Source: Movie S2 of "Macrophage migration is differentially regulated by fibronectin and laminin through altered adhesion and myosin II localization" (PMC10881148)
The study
The authors plate macrophages on glass coated with different extracellular matrix proteins, mainly fibronectin and laminin 111, and compare cell shape, adhesion and random migration in two dimensions.

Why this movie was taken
It belongs to a series in which the coating concentration was varied (0.1, 1 and 10 µg/ml). Two panels side by side: left, 1 µg/ml fibronectin; right, 1 µg/ml laminin. The panels carry no labels, so left and right follow the caption. The cells are mouse bone marrow-derived macrophages, functionally wild-type (Ink4a/Arf-null so that they persist in culture; conditional Arpc2 allele not deleted), with no inhibitor. The images are greyscale transmitted light (the methods give relief contrast, 20x objective), with no fluorescent marker shown. The methods state one image every 10 min for at least 16 h; no clock is printed. Scale bars 100 µm.

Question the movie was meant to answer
How do macrophages look and move over time on each protein at this coating concentration?

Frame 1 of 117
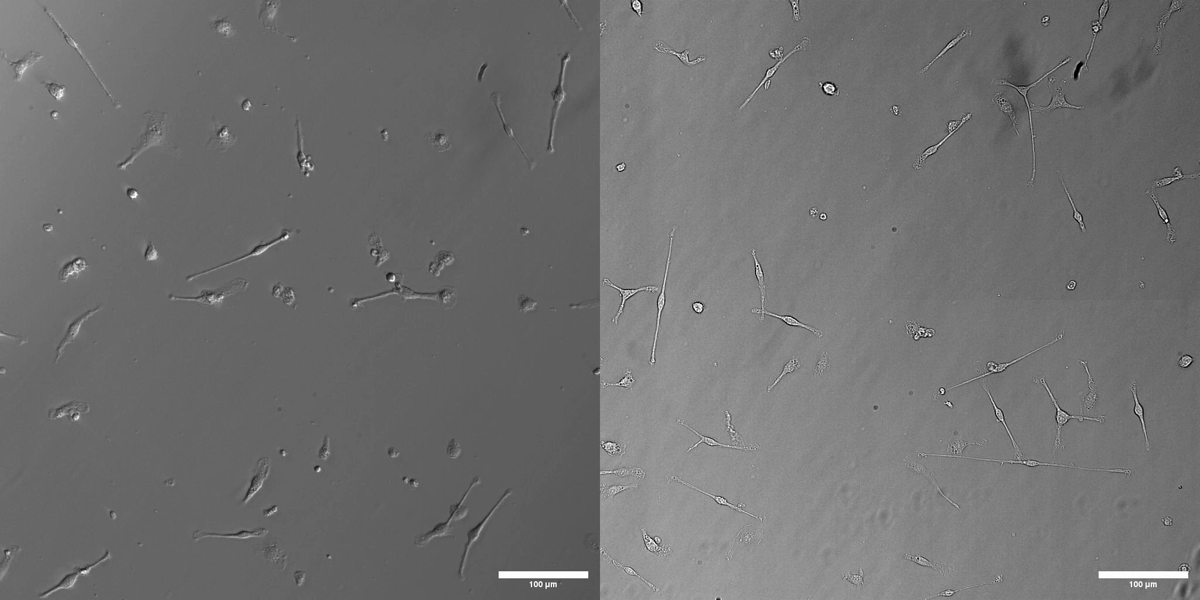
These bone marrow-derived macrophages read the protein under them through integrins: in other work, fibronectin is bound mainly by α5β1 and αv integrins, and laminin 111 by α6β1. Bound integrins anchor the actin cytoskeleton and signal to Rho-family GTPases. Rac drives Arp2/3 to build branched actin that pushes out broad lamellipodia, while RhoA and myosin II contract the body and pull in the rear. Arp2/3 is intact here, so the experiment asks how the matrix alone, at an intermediate 1 µg/ml coating, sets shape and random migration.

The cells have already attached and polarised. On fibronectin (left) the population is mixed: some macrophages are spindles roughly 100 µm long, but others spread a thin, ruffled sheet at one end and narrow to a tail at the other, as a migrating cell would, and several are compact or rounded. On laminin (right) most attached cells keep a small body with two or three slender processes, one spanning over 200 µm, and broad sheets are scarce, though the different contrast could hide thin ones. Laminin probably supports adhesion at the tips with less lateral spreading. A still cannot distinguish advancing processes from tails that failed to retract, nor show which cells move.

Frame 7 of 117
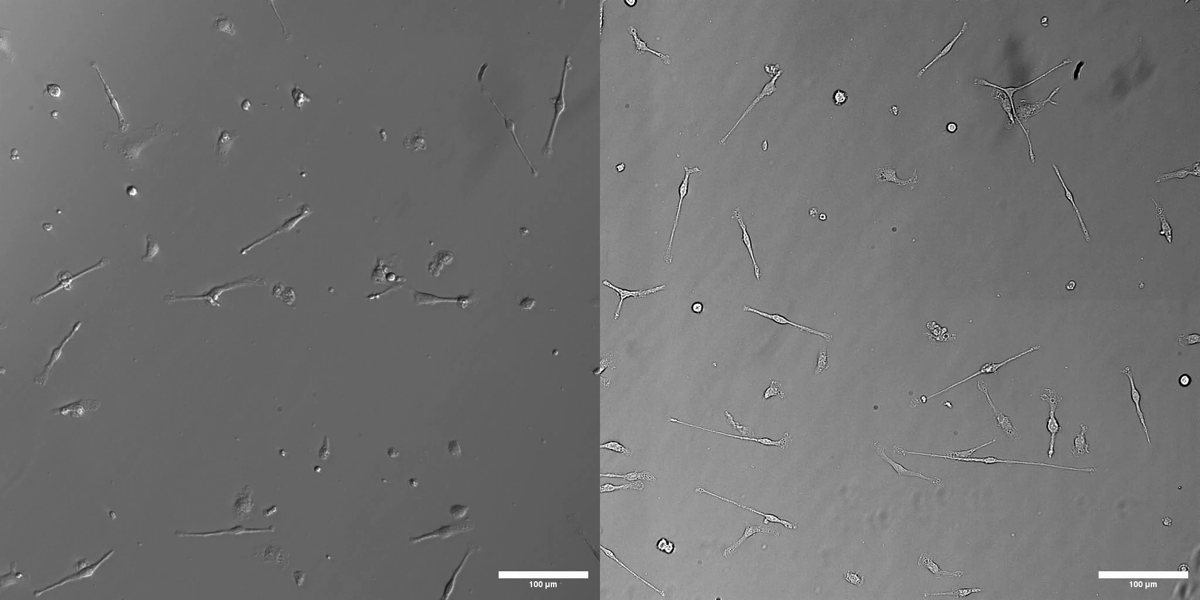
Both matrices support fast shape cycling: over about an hour, macrophages stretch, release one end, shorten and stretch again. On fibronectin, the long central spindle's front creeps forward while its rear stays nearly anchored, until the tail snaps in during the last 10 min. That delay fits myosin tension building until rear integrin adhesions fail, though neither is visible here. A compact fibronectin cell meanwhile draws out into a spindle, and a spread one keeps reshaping its sheet.

On laminin, a long spindle near the left edge sheds its lower process, compacts, and re-extends about 130 µm away. The >200 µm cell shifts its body roughly 45 µm; its rear tip follows by about 40 µm and its front tip gains about 25 µm with both processes still extended, so its length is not simply a stuck tail. A three-process cell drops to two, probably resolving competing fronts.

One laminin cell near the bottom rounds up and becomes a bright doublet, probably dividing, as Ink4a/Arf-null cells can. An hour is too short to rank motility.

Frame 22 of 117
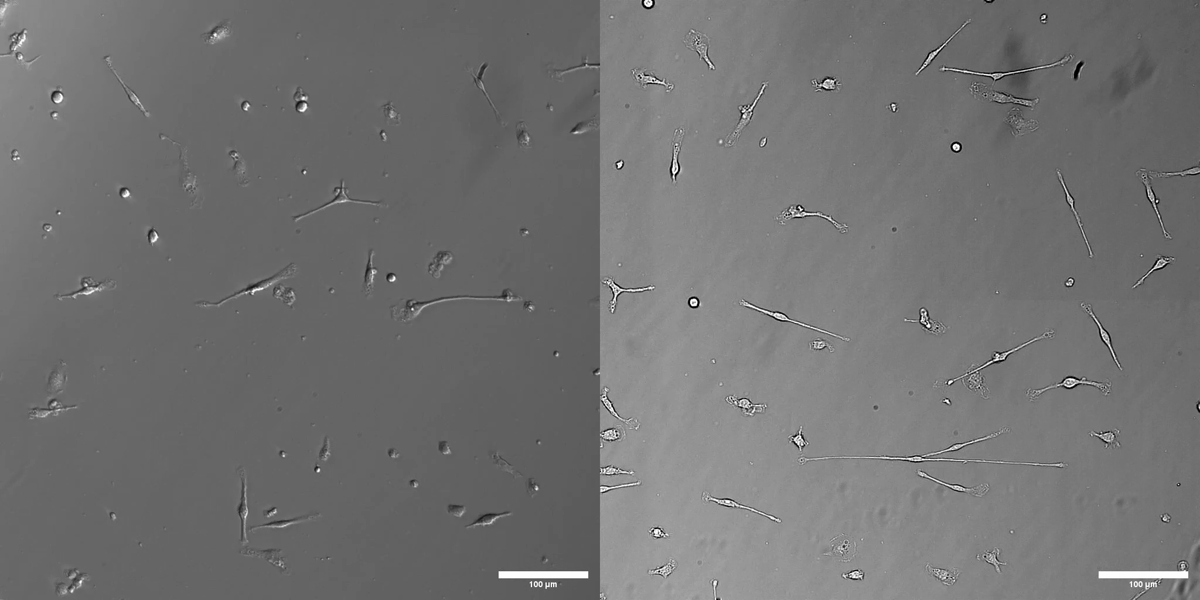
Over about 2 h 20 min, sustained migration emerges on both proteins, and on laminin long cell shape and movement go together. The >200 µm laminin macrophage moves its body about 80 µm and its slim leading process about 110 µm, while its rear tip follows by only about 30 µm, stretching the cell to nearly 300 µm. Probably the front keeps building new adhesions faster than rear adhesions release. A second laminin cell travels about 100 µm behind a compact, ruffled front, and thin, flattened cells are also visible, so frame 1 understated spreading there. Other laminin spindles and a three-process cell barely relocate.

On fibronectin, the long central spindle advances its body about 70 µm, then branches into three processes, perhaps because competing fronts appear. A spread neighbour loses polarity, becoming a flat disc, then repolarises and leaves trailing a thin tail.

Division proceeds on both proteins. Two fibronectin spindles, each about 100 µm long or more, pull in their ends, round up and split into bright doublets; one pair separates as two short crawling cells, so division turns one long cell into two short ones. The laminin doublet likewise resolves into two small, respreading cells. Mean speeds still need tracking.

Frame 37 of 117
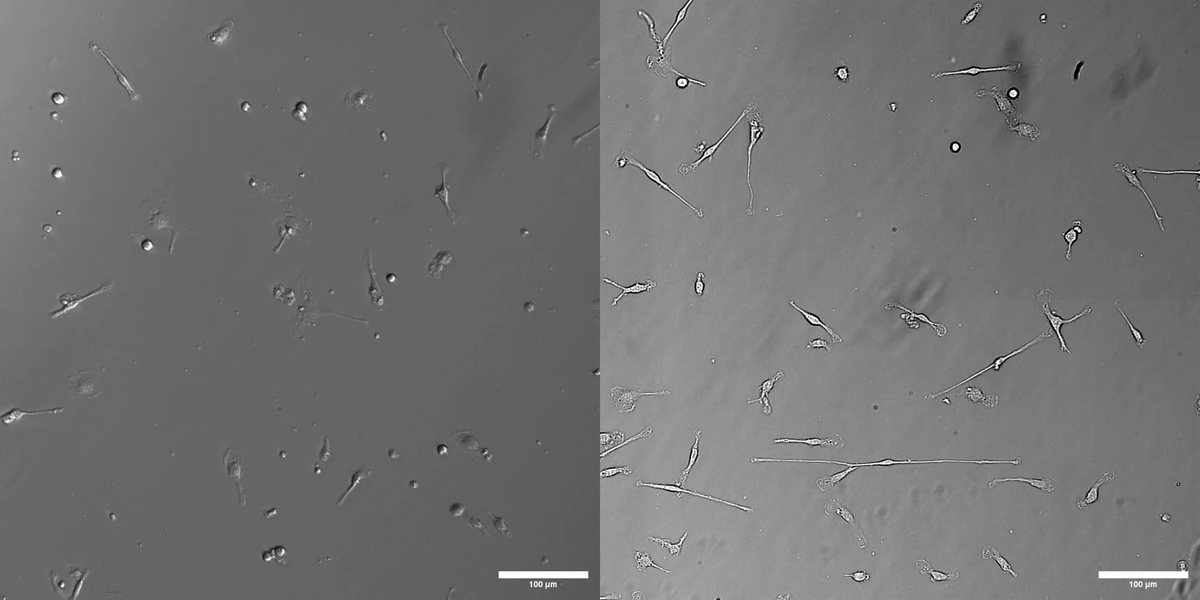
Macrophages on both proteins now relocate by resolving competing ends: one end wins, the loser is pulled in, and the cell sets off on a new axis. On fibronectin, the three-process cell collapses to a spindle and advances its body, then slides it back about 55 µm along its own length over 50 min while both tips stay nearly in place. Within one 10-min interval the end holding the body lets go and the cell snaps onto its opposite tip, so body position does not show which end is anchored; it re-extends nearly perpendicular, about 115 µm from its start. A neighbour advances a broad, thin sheet about 100 µm while its long tail shortens progressively, so release need not be abrupt.

On laminin, a ruffled front turns off the old axis, the tail comes in over about 40 min, and the cell travels about 100 µm, drawing out a new tail. The longest macrophage stretches to about 330 µm, then its rear jumps about 55 µm within 20 min, supporting delayed adhesion release under tension. Another spindle twice shortens and re-extends almost in place, so shape cycling alone does not give migration.

A fibronectin spindle rounds, becomes a doublet and ends as two small flat cells, a clear division; a flat cell then rounds into a second doublet.

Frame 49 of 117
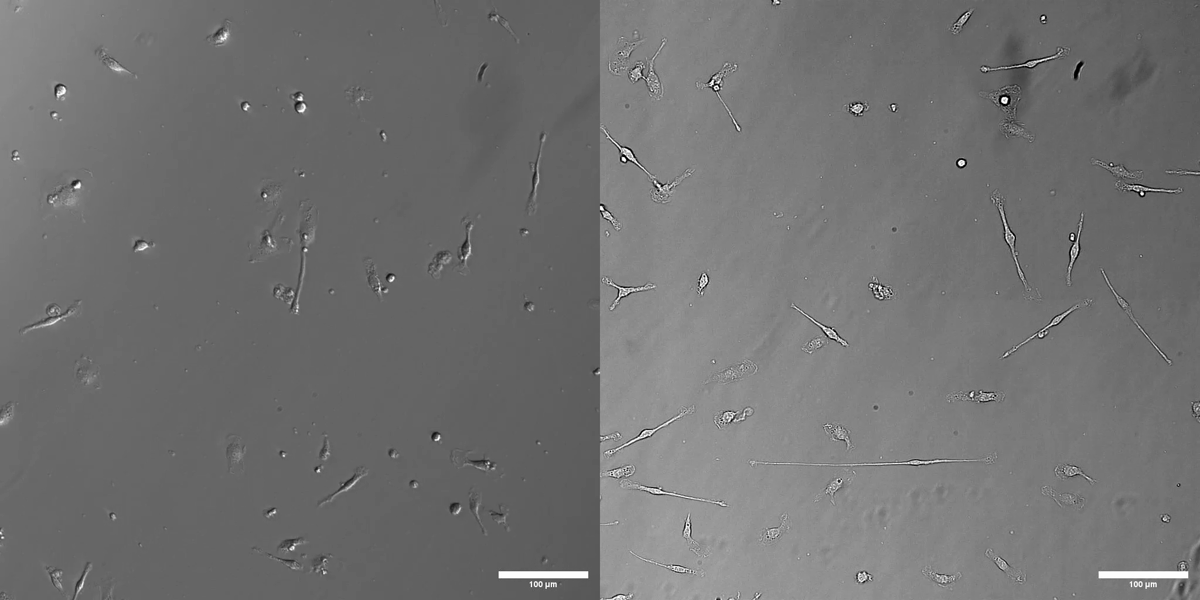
Sheet and spindle now look like interchangeable states of one macrophage rather than fixed cell types. On fibronectin, a spread cell narrows into a spindle about 90 µm long, flattens into a sheet again within roughly 40 min, and ends about 110 µm away; probably its balance of protrusion and contraction shifts. A neighbour pushes out two opposing ends across its old axis. One wins, the old tail comes in over about an hour, and the body moves about 80 µm. A flat, unpolarised disc stays put.

Laminin cells also switch: a three-process macrophage compacts to a single front, travels about 100 µm and becomes a spindle. Length still does not guarantee travel. A short cell roughly doubles in length nearly in place, while the longest keeps one tip fixed, retracts the other about 30 µm and shifts its body between them, probably held by persistent adhesions.

The fibronectin doublet flattens and later appears as two neighbouring cells, supporting division.

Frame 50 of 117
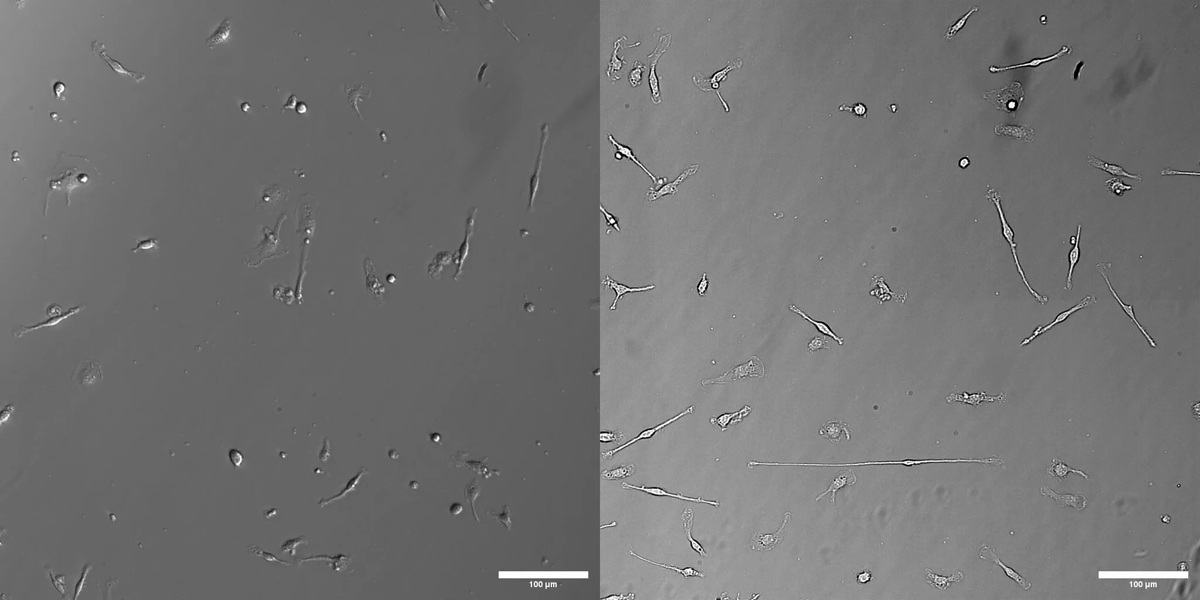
Over this single 10-min interval, macrophages on both proteins mainly redistribute contraction and protrusion within their outlines, and few travel. On laminin, the cell near the upper left pulls in its tail by about 25 µm while its opposite ends stay spread. A spindle near the right edge draws in its long process by roughly 50 µm and becomes compact, again consistent with myosin tension outlasting tip adhesions. A tapered cell widens its front into a thin fan, yet its rear stays put and it gains only a few micrometres. In a nearby spindle, the body slides about 12 µm while both tips barely move, so body displacement can occur without a new front.

On fibronectin, a flat cell rounds up completely; it may be entering mitosis or simply losing adhesion, and no division is visible yet. Another there unfolds a thin sheet and a fine tail, probably through renewed Rac-Arp2/3 protrusion.

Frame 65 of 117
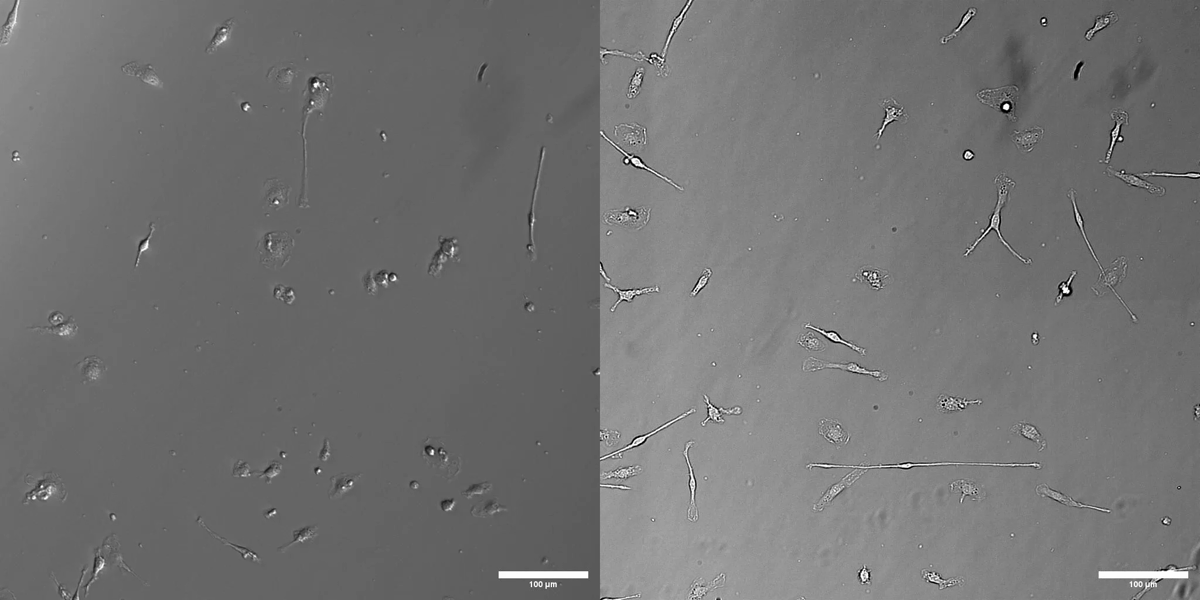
Rear anchoring now shows how a long tail forms. On fibronectin, the central macrophage first gathers in its tail; then its broad front advances from one fixed rear point, drawing out a new tail about 125 µm long as the body moves roughly 150 µm. When its front reaches a cluster of refractile bodies, the cluster leaves with it, suggesting binding or engulfment. A compact neighbour lengthens in place, while another spreads into a disc.

On laminin, the longest cell extends one tip about 40 µm, reaching roughly 320 µm, before its opposite tip retracts about 65 µm within 20 min. Its body barely moves, so the ends turn over adhesions out of step. A spindle sprouts a third process and stays forked, while a spread cell travels about 125 µm and narrows.

The rounded fibronectin cell splits into two that respread, supporting mitosis. Two laminin spindles round up in the same interval: one becomes a doublet within about 30 min, one partner re-extending by the end, and is probably dividing; the other simply re-extends as one cell. Rounding alone is therefore not diagnostic.

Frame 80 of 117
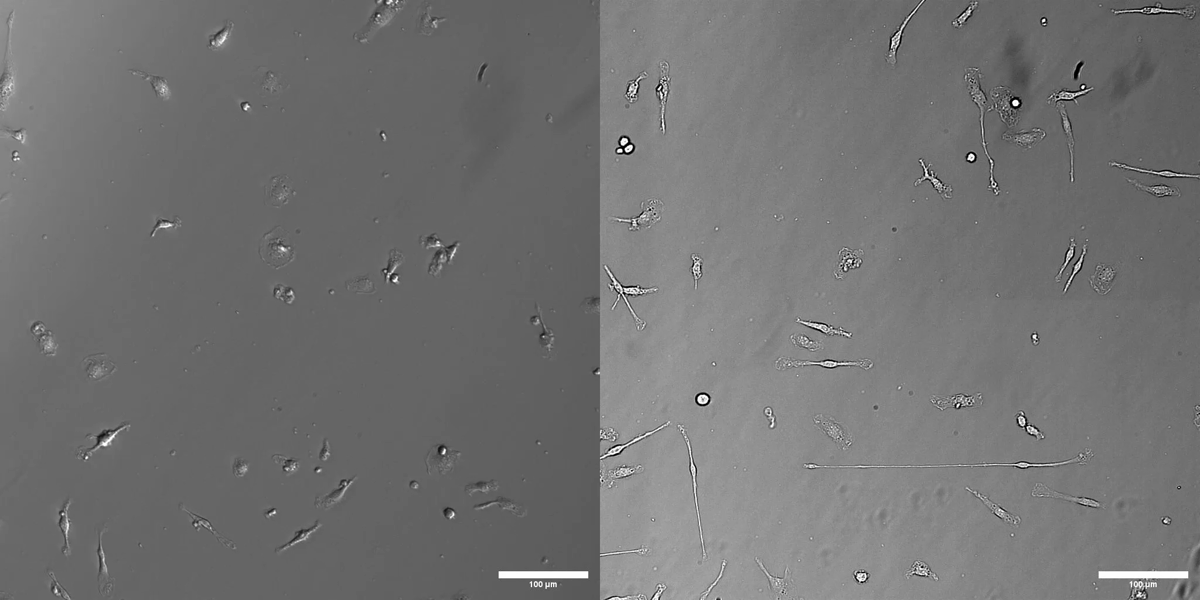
Body advance and rear release are now clearly separable steps. On laminin, the longest macrophage keeps its rear tip fixed while its body moves about 130 µm toward the other tip, which gains roughly 50 µm and ends in a small fan. So anchoring one end need not prevent travel of the body; actomyosin pulling against front adhesions probably drives it. The forked cell commits to its fan-bearing front and moves over 100 µm, trailing a long tail.

On fibronectin, the central macrophage's tail shortens progressively as it leaves the field, still carrying its refractile bodies, which strengthens binding or engulfment. Another extends a thin fan, draws its body about 50 µm into that region within 20 min, gathers in its tail, compacts and re-extends on a new axis. Flat discs stay put.

A laminin cell rounds, becomes a doublet within 30 min, then respreads as two, supporting division; other rounded cells remain unresolved.

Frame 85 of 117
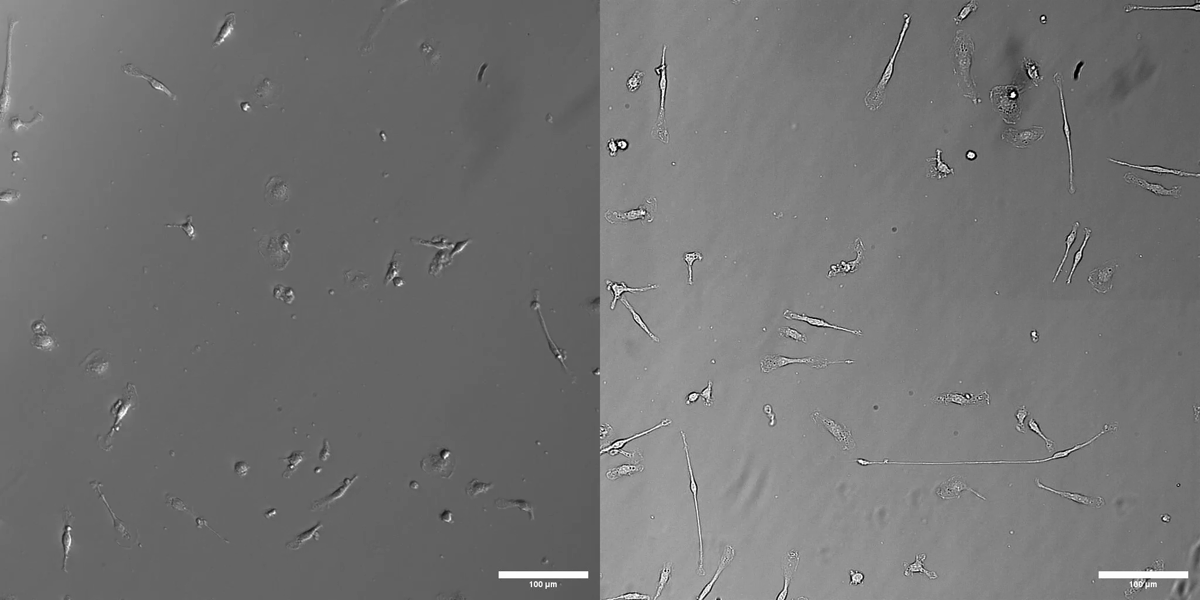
Rear adhesions are finally giving way on the laminin cells that had stretched furthest. The longest macrophage advances its body and front tip about 40 µm each while its rear tip holds; then, in the last 10 min, the rear jumps about 50 µm. This supports tension building until integrin adhesions fail. By contrast, a fan-fronted laminin cell reels in about 100 µm of tail progressively, so release can be abrupt or gradual on the same matrix. A spindle with two matching fans breaks symmetry: one end broadens and the body moves toward it while the other end thins.

On fibronectin, a spindle near the lower left flattens into a disc, then re-forms a spindle on a new axis, all within 50 min; Rac-driven spreading probably gave way to contraction. Near the right edge, a macrophage draws out a tail from a fixed rear point.

A rounded laminin cell becomes a doublet within 10 min, and one partner has begun respreading, consistent with division.

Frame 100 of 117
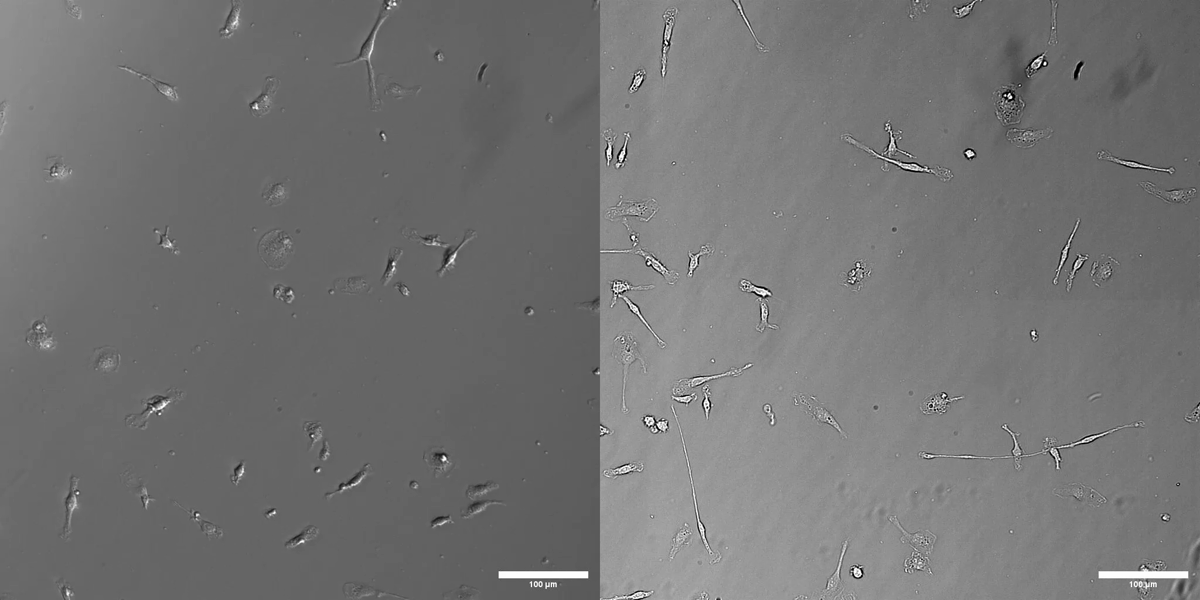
Rear release on laminin proves partial. The longest macrophage's rear jumps about 80 µm in the first 20 min, then holds for about two hours while body and front gain about 30 µm, so the rear probably re-engages adhesions once tension drops. Two neighbours come to lie across its slender tail without breaking it. A fan-fronted cell loses its tail, flattens, then advances on a new axis, drawing out another tail from a near-fixed point; its body ends roughly 100 µm away.

On fibronectin, the macrophage carrying refractile bodies reverses at the field edge: the tail it had left in view opens into a broad fan, the body slides back along it, and the cargo now trails at the new rear. It then forks into three processes, so branching is not laminin-specific. A neighbour near the lower left creeps one way, compacts, then reverses behind a new fan and gathers in the tail within 30 min, as if front and rear had swapped. A flat disc widens in place; spreading alone does not give travel.

The earlier laminin doublet becomes two small spindles, supporting division. Another laminin cell rounds and becomes a doublet within 20 min.

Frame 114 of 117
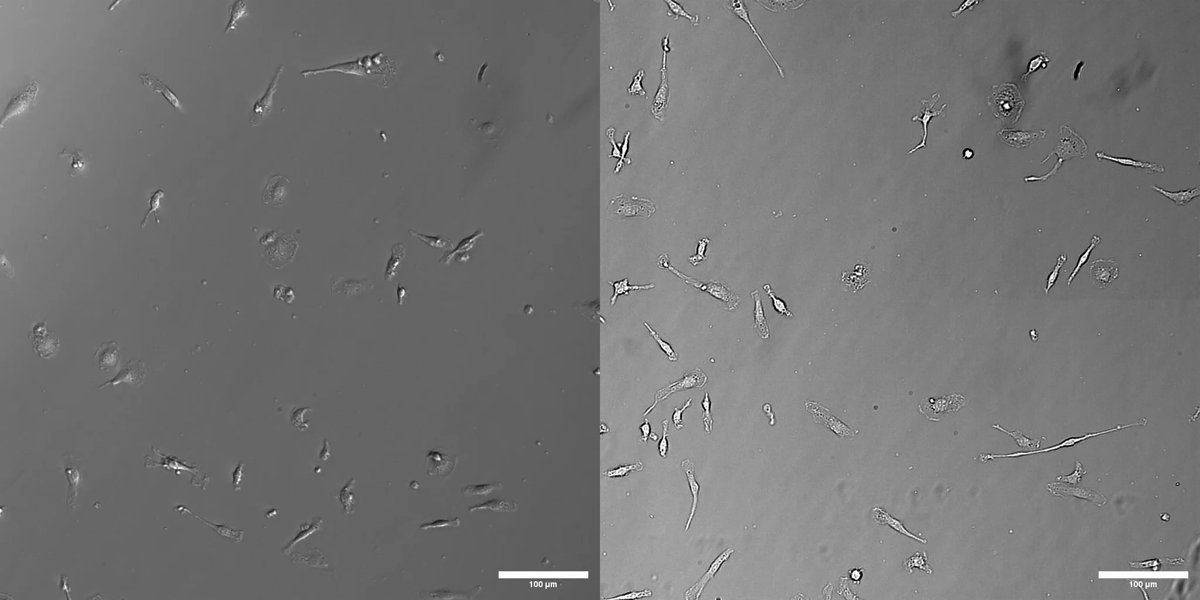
Rear release and travel come apart in both directions. On laminin, the longest macrophage's rear holds for about 80 min, then pulls in roughly 75 µm within 30 min, yet body and front tip do not advance. Released tension therefore shortens this cell, which probably needs fresh front protrusion to travel. A shorter laminin cell shows the productive version: its front broadens into a fan, the tail follows, and the body moves about 160 µm. The neighbours that crossed the longest cell's tail move off before that tail lets go.

On fibronectin, the forked cell first spreads one arm, drops another within about 20 min, then thins the spread arm into a tail and opens a fan at the opposite end, so polarity reverses. A flat disc polarises, gains a fan and tail, and travels about 95 µm before turning beside a stationary disc. Discs can thus be a paused state, not a fixed non-motile type.

The laminin doublet becomes two small spindles, supporting division.

